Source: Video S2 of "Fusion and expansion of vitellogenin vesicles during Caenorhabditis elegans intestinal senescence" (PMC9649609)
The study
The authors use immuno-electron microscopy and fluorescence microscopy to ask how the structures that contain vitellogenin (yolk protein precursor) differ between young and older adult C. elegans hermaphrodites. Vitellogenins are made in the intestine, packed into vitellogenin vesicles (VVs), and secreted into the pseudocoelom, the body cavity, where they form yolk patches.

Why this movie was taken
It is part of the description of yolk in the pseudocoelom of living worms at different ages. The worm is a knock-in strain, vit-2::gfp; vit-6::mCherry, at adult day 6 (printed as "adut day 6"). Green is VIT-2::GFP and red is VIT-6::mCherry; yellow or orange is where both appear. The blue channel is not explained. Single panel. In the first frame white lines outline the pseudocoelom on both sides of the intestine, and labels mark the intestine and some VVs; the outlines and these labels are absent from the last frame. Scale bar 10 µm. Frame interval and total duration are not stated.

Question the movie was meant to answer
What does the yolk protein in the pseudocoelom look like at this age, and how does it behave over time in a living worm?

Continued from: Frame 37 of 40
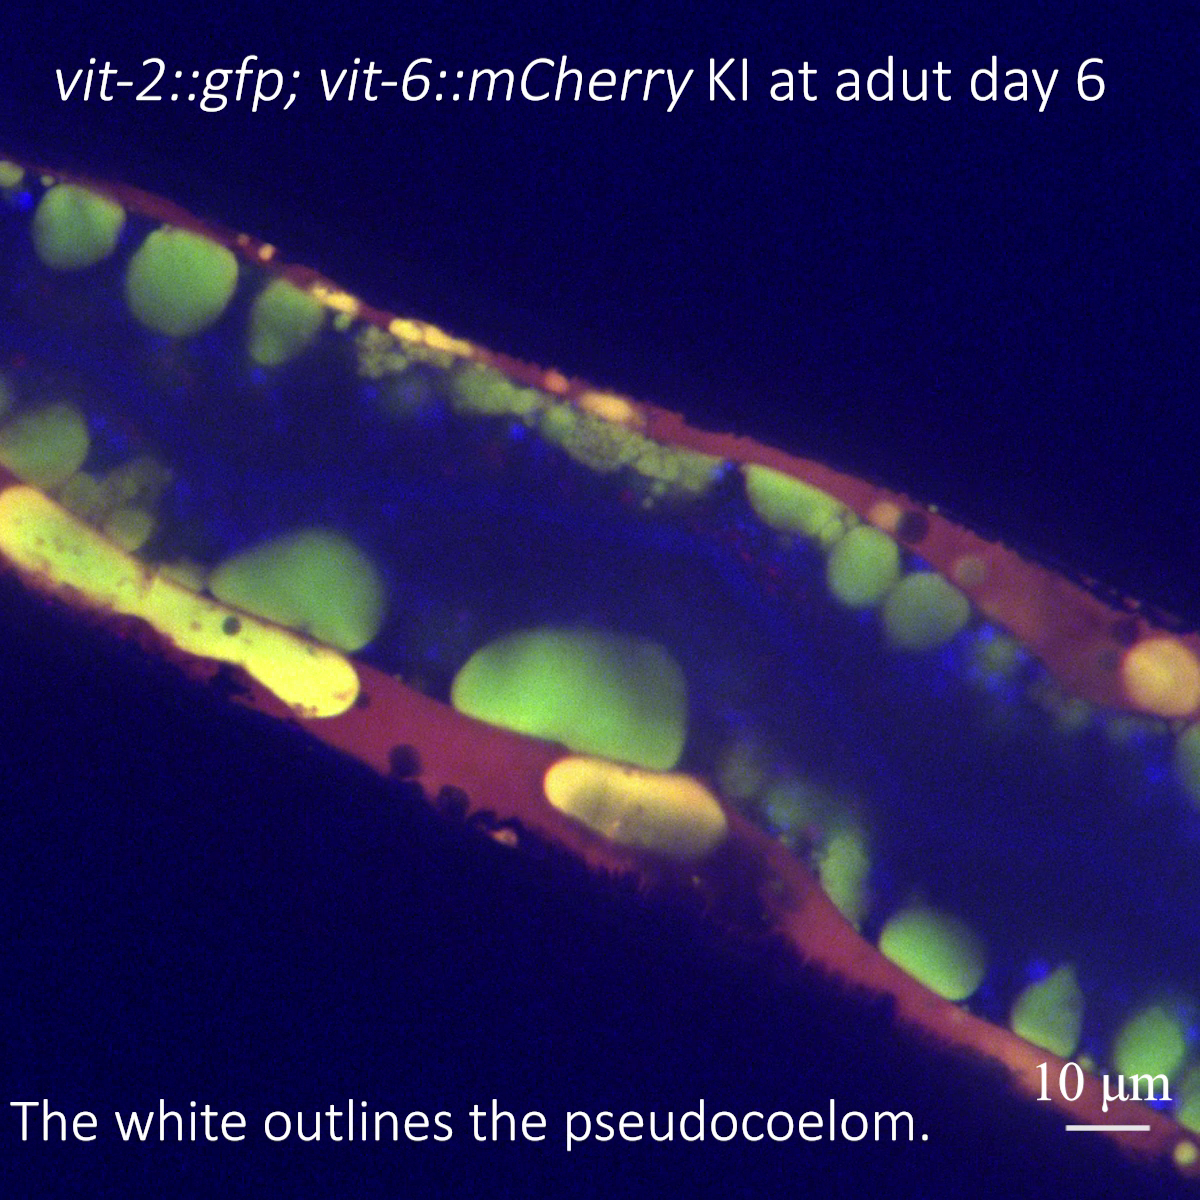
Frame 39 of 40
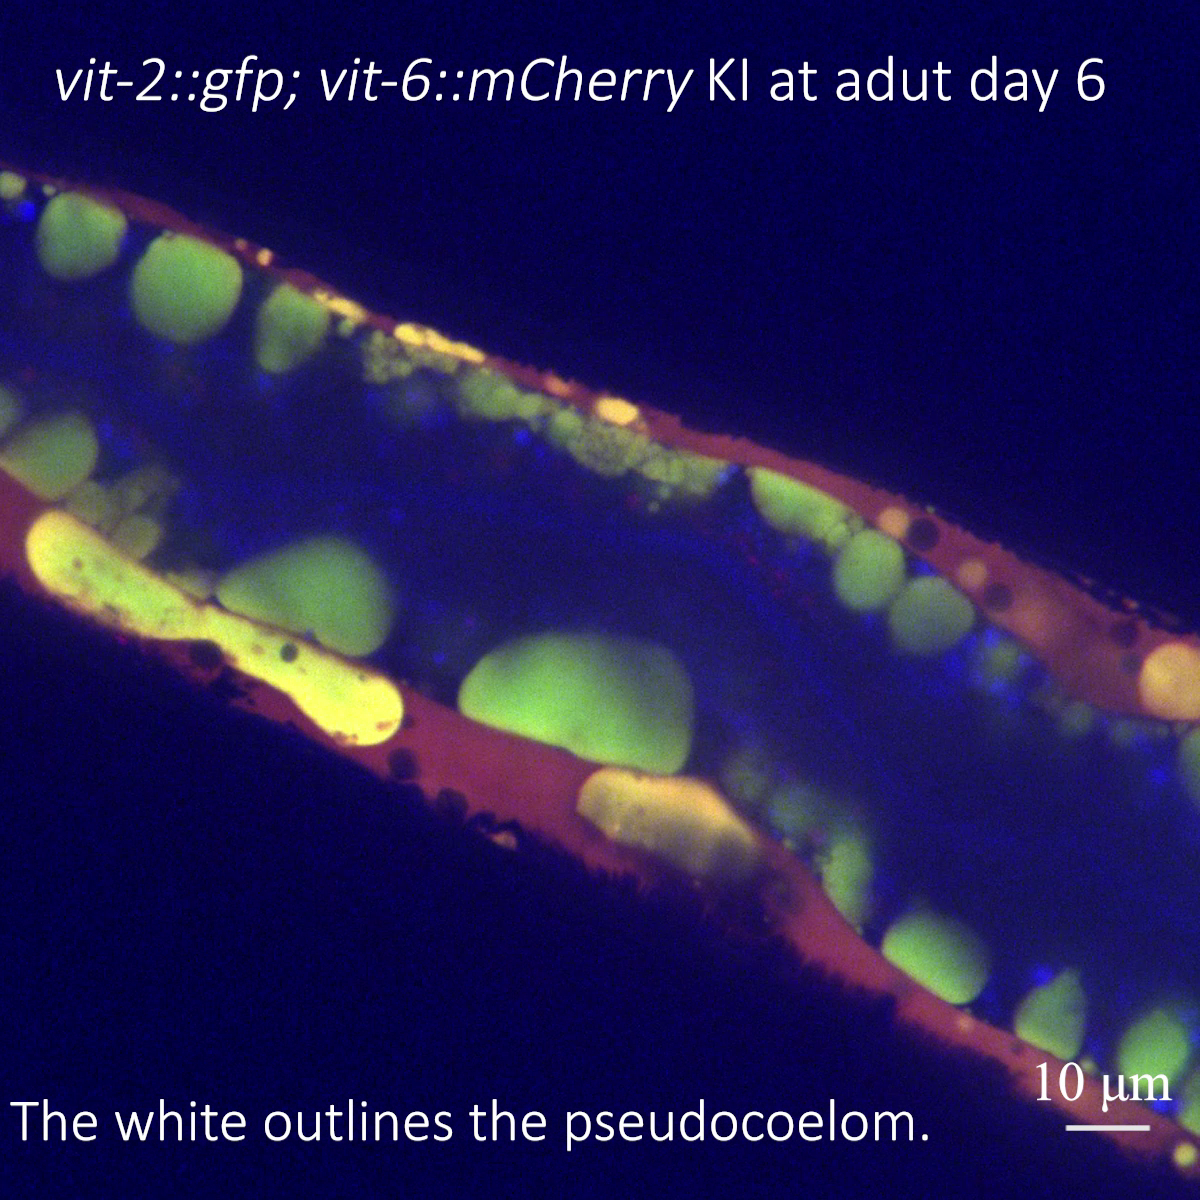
The body fluid swings forward once more, carrying yolk past the gut and undoing the last retreat. The large VIT-2/VIT-6 patch advances about 6 µm at its leading end and the smaller one about 5 µm at its rear, against about 1 µm for adjacent VVs. The fluid gap between them stays near 24 µm, as expected if one column of fluid carries both.

The large patch remains one body; its rounded trailing end comes back into view with VIT-6-rich fluid behind. The waist returns beside the dark body at the body wall, supporting a reversible deformation where soft yolk passes an obstacle, though that body may simply have refocused. The inclusion and the faint gut-facing cleft advance about 7 µm, so the cleft travels with the yolk and is not simply set by the gut's contour; an incompletely fused seam is one possibility.

Across the gut, the round patch outpaces its neighbouring VVs by only about 1 µm, so flow remains stronger on the first side.

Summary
The intestine packs vitellogenin into VVs and secretes it into the pseudocoelom, where yolk occurs as a diffuse VIT-6-rich fluid and as discrete patches containing VIT-2 and VIT-6. No time scale is given, and each image is shown twice, so I use frame numbers. The fluid carried the patches along the gut in alternating pulses: one way by frame 3 (about 8-9 µm), back by frame 9 (about 11 µm), then the first way again through frames 11-13. Smaller swings followed to frame 21, near-rest at frame 27, a forward drift at frames 31-33, a retreat at frame 37 and an advance at frame 39. The large patch then lay within a few µm of its starting place, with its waist restored beside a dark body at the body wall. This is sloshing, with little net transport. Neighbouring VVs usually shifted only 1-3 µm, partly with the whole worm. The two patches bent and sheared but neither dispersed nor met. Two droplets at the body wall probably fused with the smaller patch: each became a nub on it as it slid over them (frames 7 and 13), then was gone. No secretion event was seen. Body or gut movement probably drives the pulses.

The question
The movie answers this clearly for one day-6 worm, but only partly overall. Frames 1 and 39 show the appearance: VIT-6::mCherry spread through the pseudocoelomic fluid, with smooth-edged patches and droplets carrying both proteins, some tens of µm long. Frames 3, 9, 11, 13, 21 and 39 show the behaviour: patches slide back and forth past the VVs, deform, and remain distinct from the fluid; frames 5-15 show droplets joining a patch, as droplets do in the companion movie of a day-5 worm. Protein fringes, as in frame 11, probably reflect motion between exposures, so the proteins appear to travel together. Speeds cannot be obtained without a frame interval, swings between images may be missed, focus and shading obscure some shape changes, and one age gives no comparison.

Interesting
1. VIT-2::GFP is strong in VVs and weak in the fluid, VIT-6::mCherry is about equally bright in both, and patches are brightest for both. VIT-6 is known to be cleaved after leaving the gut [PMC6625598], so a soluble tagged fragment could fill the fluid. The pattern is clear, but bleed-through, tag stability or cleavage could contribute. Single-label worms, swapped tags and blots of body fluid would test this.

2. The large patch deforms reversibly while its inclusion outruns its ends, a cleft travels with it, and the smaller patch seems to absorb droplets. This suggests a viscous liquid, perhaps with an unfused seam. I am fairly confident of liquid behaviour and unsure of the seam. FRAP within the patch and across the cleft, with fast z-stacks, would distinguish liquid from gel and confirm fusion.

3. Yolk usually moves less across the gut, and dark bodies near the body wall hardly move. Uneven squeezing, channel width or attachment could explain this. The asymmetry is fairly secure here, its cause speculative. Imaging tracer beads in paralysed and moving worms, with a lipid dye for the dark bodies, would help.

